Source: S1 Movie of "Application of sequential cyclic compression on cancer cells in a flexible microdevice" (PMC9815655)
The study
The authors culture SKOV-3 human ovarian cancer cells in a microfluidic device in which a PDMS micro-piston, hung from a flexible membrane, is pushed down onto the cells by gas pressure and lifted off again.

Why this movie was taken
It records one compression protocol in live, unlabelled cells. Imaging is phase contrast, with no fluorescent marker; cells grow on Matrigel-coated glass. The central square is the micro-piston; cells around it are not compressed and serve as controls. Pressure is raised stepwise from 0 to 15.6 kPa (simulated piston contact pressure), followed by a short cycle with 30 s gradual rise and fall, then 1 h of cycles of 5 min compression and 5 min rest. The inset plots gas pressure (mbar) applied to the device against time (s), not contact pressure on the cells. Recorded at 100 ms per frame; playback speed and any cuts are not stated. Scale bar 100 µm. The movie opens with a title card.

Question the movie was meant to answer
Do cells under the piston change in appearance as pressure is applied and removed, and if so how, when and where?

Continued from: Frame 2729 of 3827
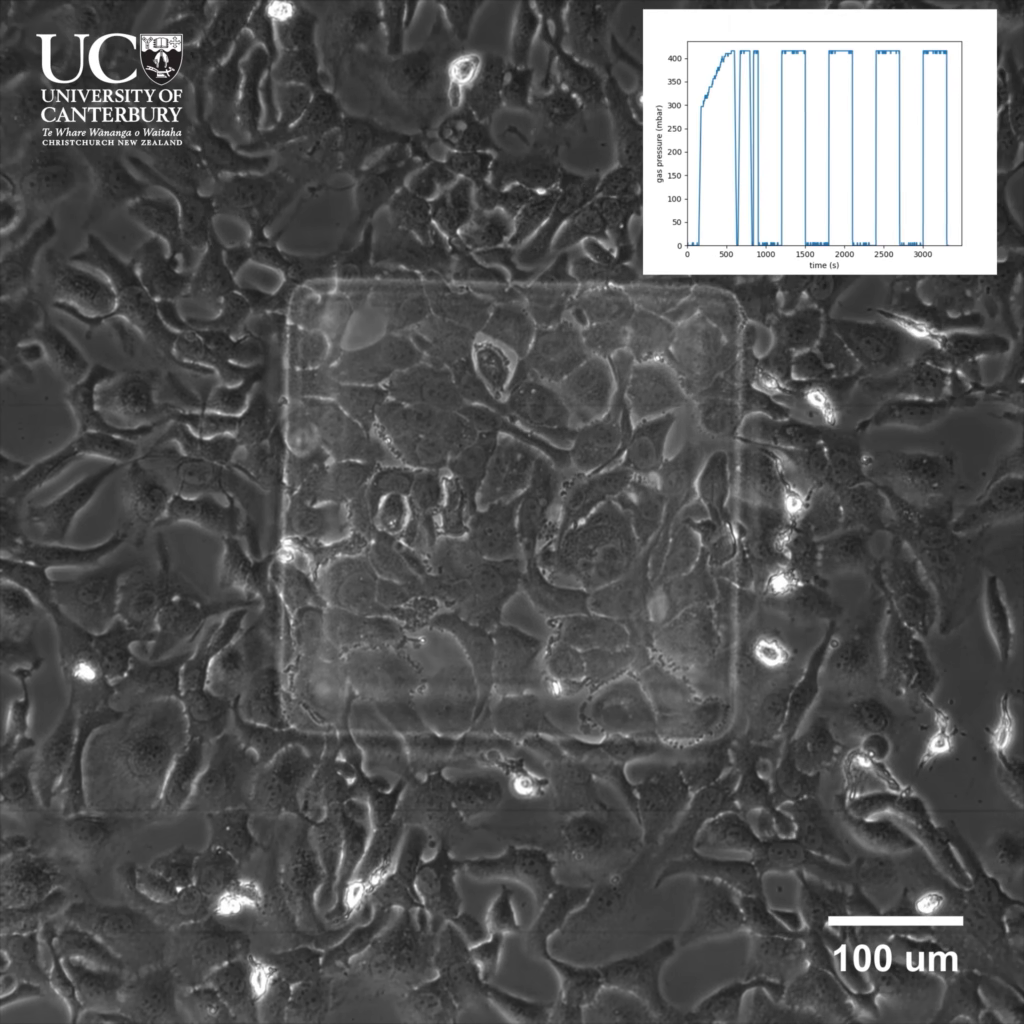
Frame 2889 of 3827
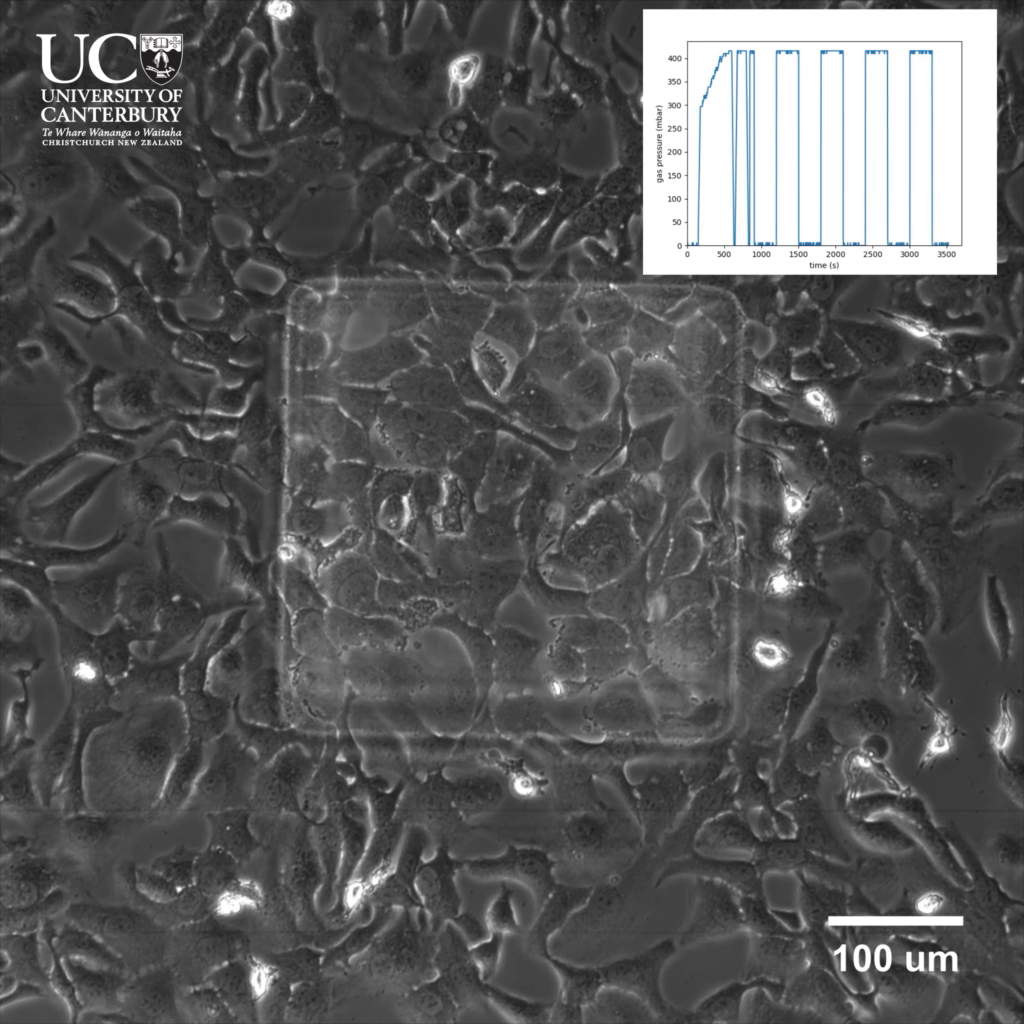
The SKOV-3 cells pass from fast recoil into slower, local recovery as gas pressure stays at zero for roughly 200 s after the fourth hold. The oval cell and its granular neighbour keep their regained relief, so their elastic rebound was essentially over early, although the neighbour remains granular.

Membrane near the large cell's nucleus smooths as its curved ridges give way to an evenly granular interior, while a bright streak at its upper margin, lost under load, returns early and persists. Slack membrane may be absorbed in one place and gather into a fold or bulge in another. Fine beads also thin out along several borders in the lower right of the piston, as after the first short cycles, which favours reversible blebs or folds there, probably retracted as actin rebuilds beneath them.

The beaded-edged cell's body narrows and pales within its leaf-shaped outline over minutes, slower than elastic recoil, so actomyosin contraction or progressive loss of edge attachment could drive it. The crumpled mass at the left rim stays bright and the gap beside the lower-right cluster stays open, so neither change relaxes with rest. Cells outside barely change, and many nuclei remain visible under the piston.

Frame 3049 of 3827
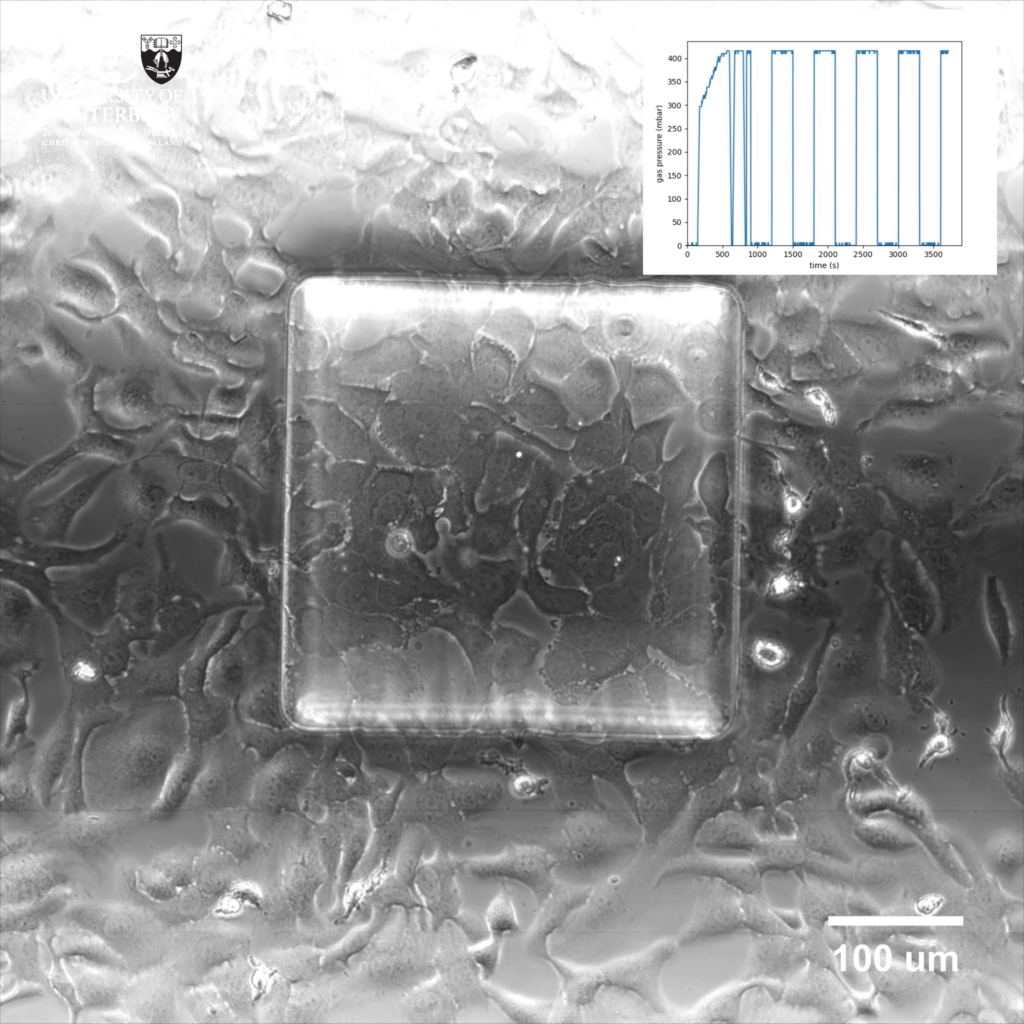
The SKOV-3 cells under the piston are collapsing for a fifth long hold, so the extra minute or so of rest did not change how they meet load. About 25 s after the real load, the oval cell had already lost its bright rim, while the granular neighbour kept a firm outline that dwindled to a chain of specks over roughly the next 100 s. That order again fits elastic collapse, then viscous flow and fluid loss.

Below the neighbour, the smooth pale pocket sends up a small round head about a minute into the hold, which swells into the neighbour's lower end as that end flattens. Fluid squeezed between cells or a large pressure-driven bleb could produce it; either way the local barrier gave way under load.

The beaded-edged cell's narrow body widens toward its leaf-shaped outline as it fades, with beads along its advancing edge. Flattening probably pushes cytoplasm sideways. The large cell's upper streak vanishes, and curved wrinkles and border beads remain. Several nuclei stay visible, and neighbours away from the piston's rim keep their shapes.

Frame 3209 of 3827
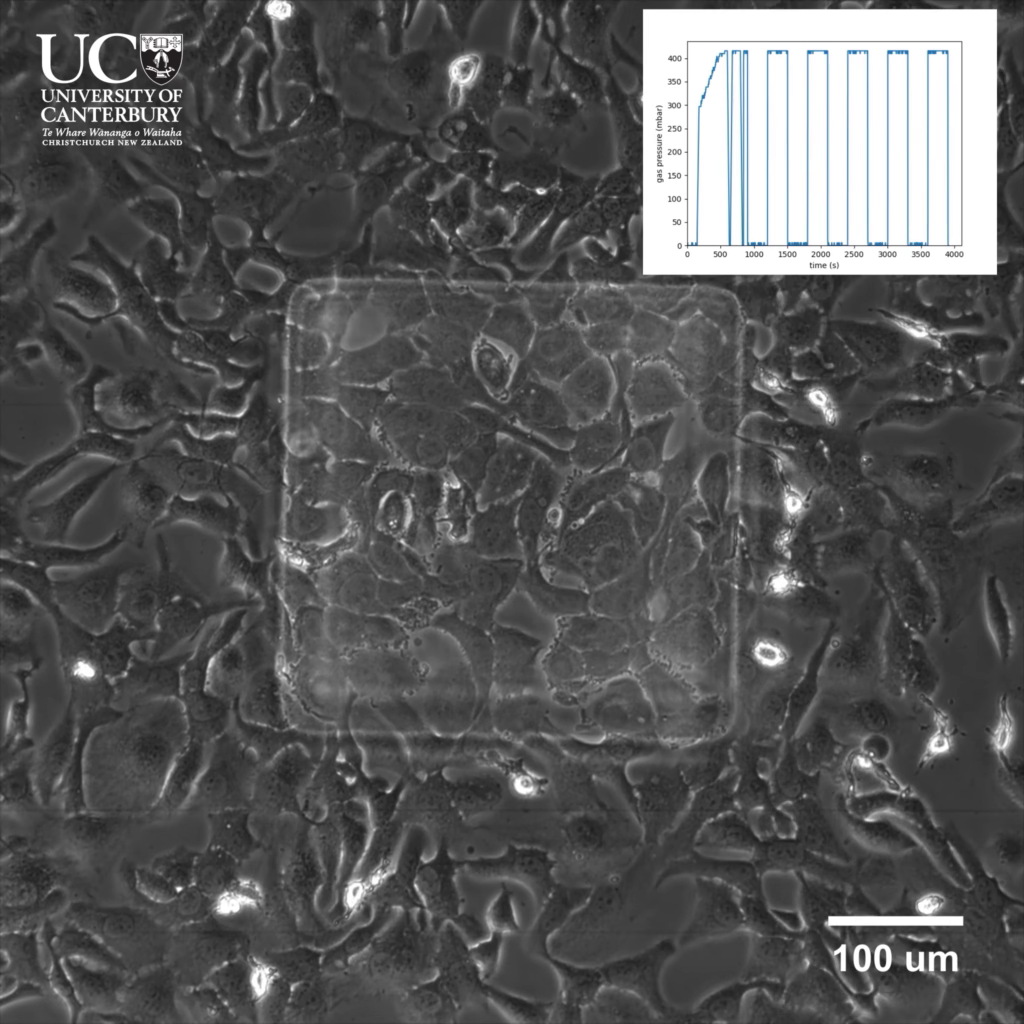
The SKOV-3 cells have just recoiled from a fifth 5 min hold, so their elastic rebound has survived five holds over about 45 min. Over the last 180 s or so of constant load they only crept: the beaded-edged cell's outline thinned and lost many of its beads, while the granular neighbour stayed reduced to specks and rings, with the smooth round head below it nearly pinched off from its pale pocket. Within about 15 s of release the oval cell already has a bright rim and the neighbour stands tall, probably driven by energy stored in cortex and cytoskeleton.

Recoil is not complete repair. The beaded-edged cell returns as a broad dark body that is only starting to narrow, and beads line several lower borders, consistent with slack membrane folding or blebbing as load lifts. The large cell's curved ridges return as well. The round head merges with the neighbour's lower end, so its separate shape depended on load, whether fluid pocket or bleb. The gap beside the lower-right cluster stays open, and the crumpled cell at the left rim lies bright under the edge. Many nuclei remain visible and neighbours away from the rim keep their shapes, arguing against widespread rupture, though viability is untested here.

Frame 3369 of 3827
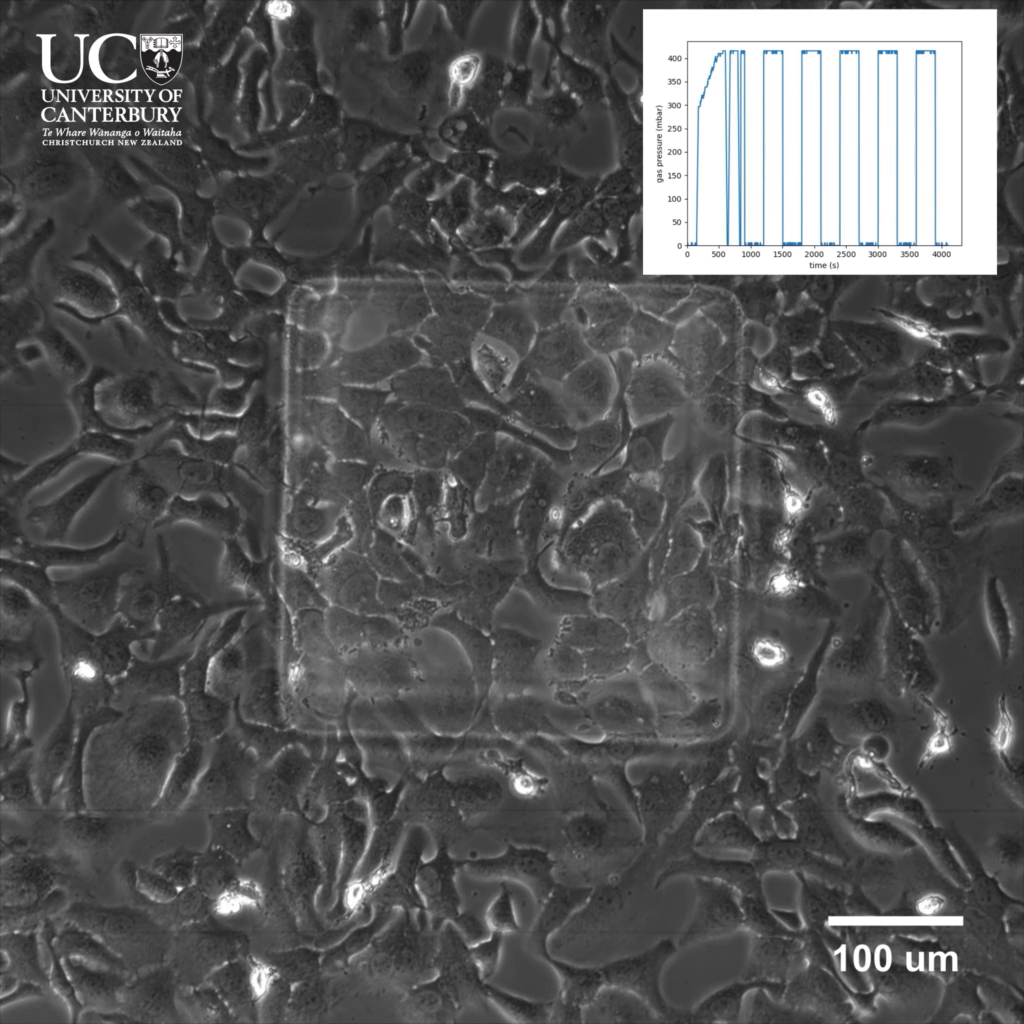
The SKOV-3 cells recover slowly and locally after the fifth hold, as gas pressure stays at zero for roughly 200 s. The oval cell and granular neighbour keep their regained height, although the oval cell narrows and brightens along one side. Fine beads thin out along several lower-right borders, as after the fourth hold, again favouring reversible blebs or folds, probably retracted as actin rebuilds beneath the membrane.

The large cell right of centre changes most: its inner ridges give way to a darker granular body, with a brighter, scalloped upper margin and a pale crescent on its lower left. Mostly completed in the first half of the rest, this is slower than elastic recoil, so actomyosin contraction or gradual membrane gathering could drive it.

The beaded-edged cell narrows and pales over the same minutes, so lasting injury, weakened attachment or contraction remains possible. Unloaded neighbours barely change.

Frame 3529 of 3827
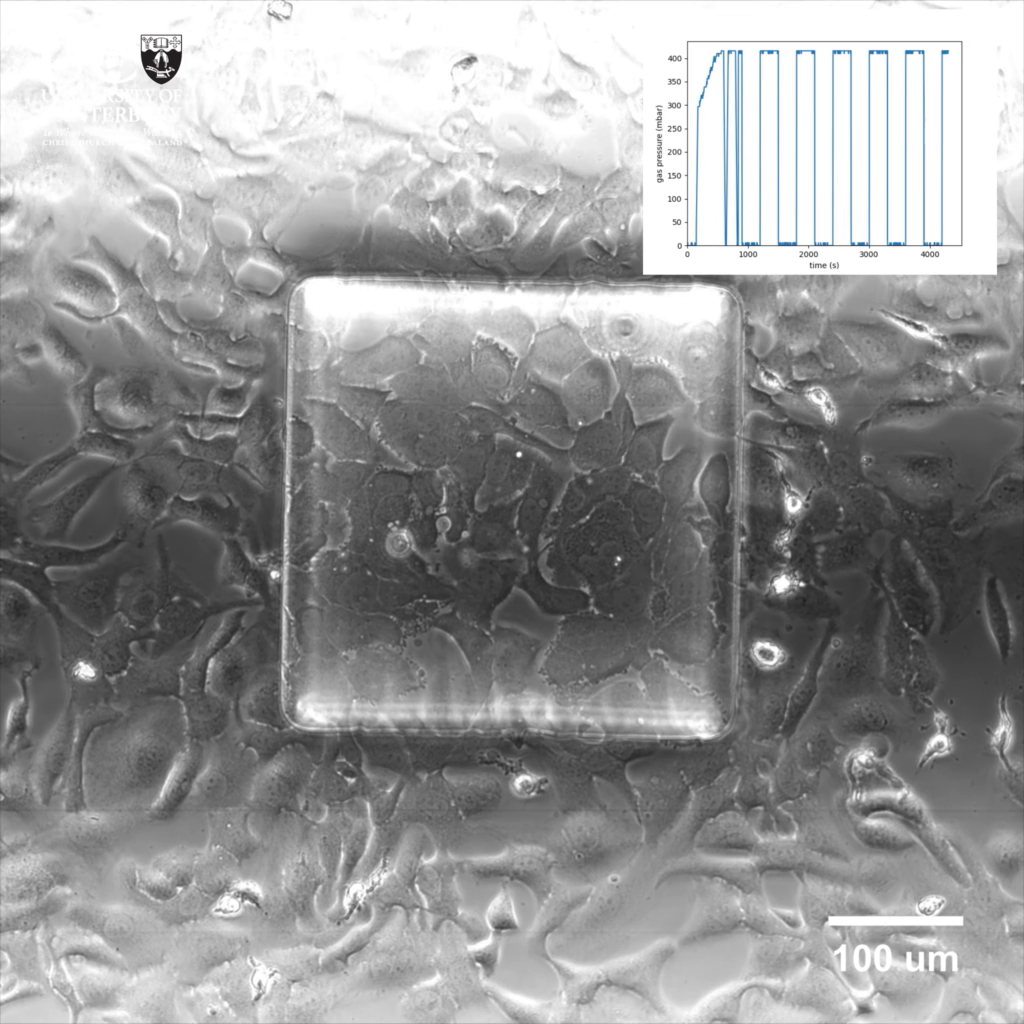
The SKOV-3 cells under the piston collapse for a sixth long hold, now close to the hour of cycling, and they still yield in the same order. The last 80 s or so of rest brought little change. Soon after the real load the oval cell had already lost its bright rim, while the granular neighbour kept some relief that faded over roughly the next 100 s. Elastic collapse followed by viscous flow and fluid loss still fits.

The beaded-edged cell first rounds out within its leaf-shaped outline, then thins into a faint sheet with beads gathered along its upper border, again as if load pushes cytoplasm outward. The smooth round body at the granular neighbour's lower end stands out again as it flattens, earlier in this hold than in the last, so the pocket or bleb formed there had not fully healed. The large cell's bright scalloped margin sinks to a thin beaded line around fine concentric wrinkles, so it was raised membrane.

At the left rim, the crumpled cell's bright mass jumps outside the edge as the piston lands, leaving a stretched arm beneath it. Load and release thus drag this cell to and fro across the edge. Other unloaded neighbours keep their shapes despite the strong shading.

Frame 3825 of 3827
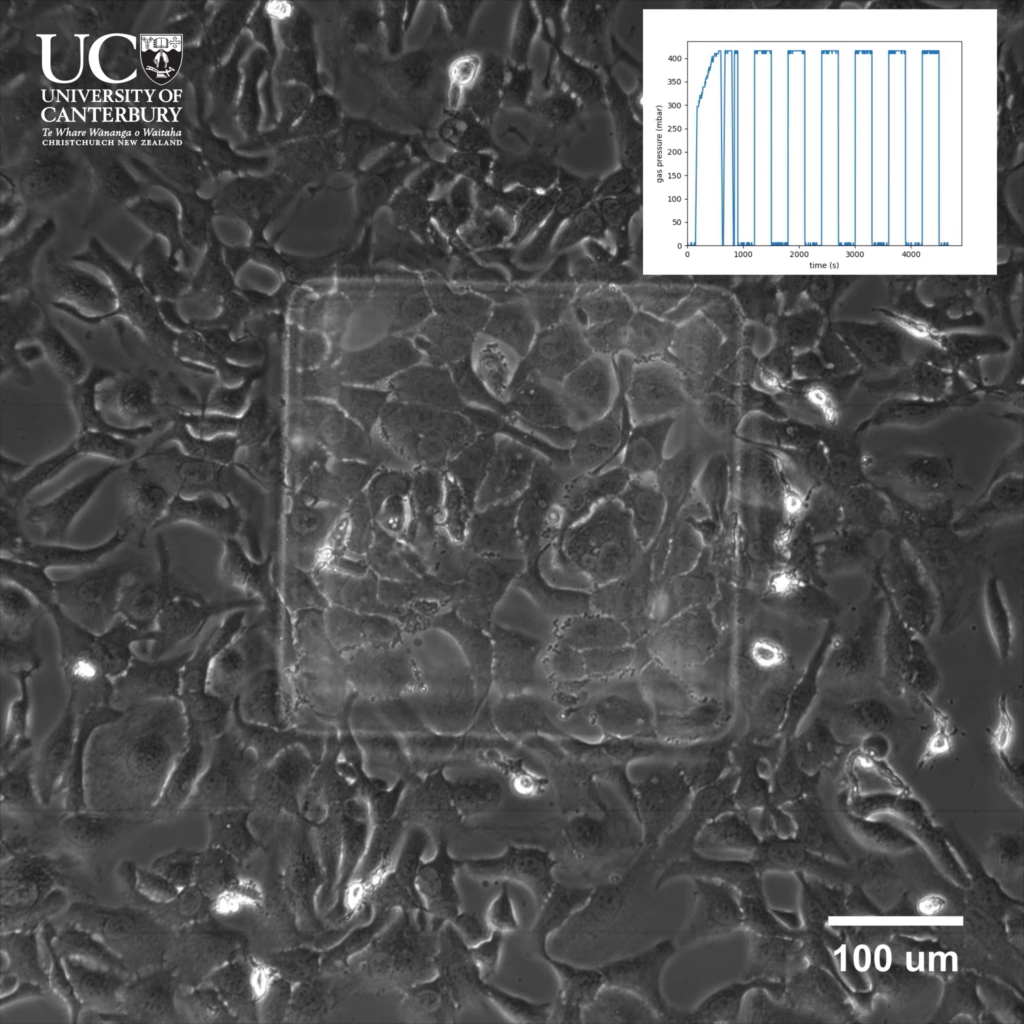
The SKOV-3 cells recoil from a sixth long hold, so about an hour of cycling has not abolished their elastic recovery. They crept little late in the hold; after release the oval cell and granular neighbour promptly stood up, then kept their relief through roughly 190 s at zero gas pressure. The neighbour's smooth round body had drawn out into a pale streak under load and is no longer distinct, fitting a load-driven bleb or trapped fluid.

One cell loses its place. At release the cell lying across the left rim pulls free of the edge and crumples into a bright, granular mass well inside it, where it stays, so repeated drag at the rim has broken its adhesions. Lower-right borders also keep more beads than at the same delay after any earlier hold, suggesting that membrane-cortex repair is slowing. The gap beside them stays open.

The beaded-edged cell retracts in two steps: a dark body appears early, then narrows over the next minute or two, exposing more of its pale leaf-shaped outline. The large cell regains its bright scalloped margin. Neighbours away from the rim keep their shapes, linking these changes to compression. Flattening is largely reversible, but some cells retain altered surfaces or positions, and phase contrast cannot establish their viability.

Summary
SKOV-3 cells resist load through a tensioned actin cortex and cytoskeleton around poorly compressible cytoplasm, while adhesions to Matrigel hold them in place. The inset clock runs ahead of the images, by about 40 s early and under 10 s by the end, so delays here are counted from the optical onset of load. Cells rested, then changed little up to about 360 mbar. Between there and 415 mbar they yielded in steps, tall refractile cells first and the spread layer last, then regained relief on three releases.

Six 5 min holds followed, starting at about 1200, 1800, 2400, 3000, 3600 and 4200 s. In each, the oval cell collapsed within 10 to 30 s, while its granular neighbour and the large cell sank over 1 to 3 min, probably through viscous flow and fluid loss, though piston creep may contribute. This order and speed did not change with cycle. On release most cells stood up promptly, probably by elastic recoil, and local remodelling continued over minutes. Some changes lasted: a refractile cell never re-rounded, a thin cell turned granular, a gap opened in the layer and one cell at the rim tore loose. Widespread detachment or rupture was not evident.

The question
Yes: cells under the piston flatten, lose halos and outlines under load, and largely regain relief when it lifts. Clear flattening came late in the first rise, between frames 400 and 526, and recurred in every hold (for example, frames 1209, 2017, 3049, 3529). Recovery shows at frames 1513, 1857, 2337, 2729, 3209 and 3825. Neighbours away from the rim keep their shapes, although their brightness switches with pressure too, so shape is better evidence than brightness. In other cells, MCF-10A, height also recovered after cyclic compression (PMC6198036). The movie answers when and where clearly, but how only partly: it cannot measure height, volume or contact pressure, or separate stable blebs, folds and injury.

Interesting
Beads along lower-right borders thin out within about 2 min of most releases, but after the sixth hold about a fifth more than usual remain at the same delay, while unloaded areas do not change. Membrane-cortex repair may be slowing. Confidence is good for reversibility, moderate for the late rise in one region. In the paper's companion actin-GFP movie, mean signal under the piston at rest after the hour of cycling is about 30% lower than at the start, against about 10% in areas sampled outside, so cortex loss is plausible; membrane and actin reporters together would test it.

Damage is local. A cell straddling the left rim is dragged across the edge from the fourth hold and pulls free at the sixth release; a smooth gap opens late in the third hold and widens to about 40 µm, partly during rest. Edge shear and weakened adhesion are likely causes; paxillin imaging and a permeability dye would test them.

The beaded-edged cell, already compact inside a leaf-shaped outline before loading, spreads under each hold, then narrows and pales over 2 to 3 min after every release. That pace is slower than recoil, so contraction or progressive detachment is possible; myosin inhibition would discriminate. The large cell forms curved wrinkles around its nucleus under load and a scalloped bright margin at rest, suggesting buckled membrane or nuclear envelope; lamin and membrane imaging would separate these.

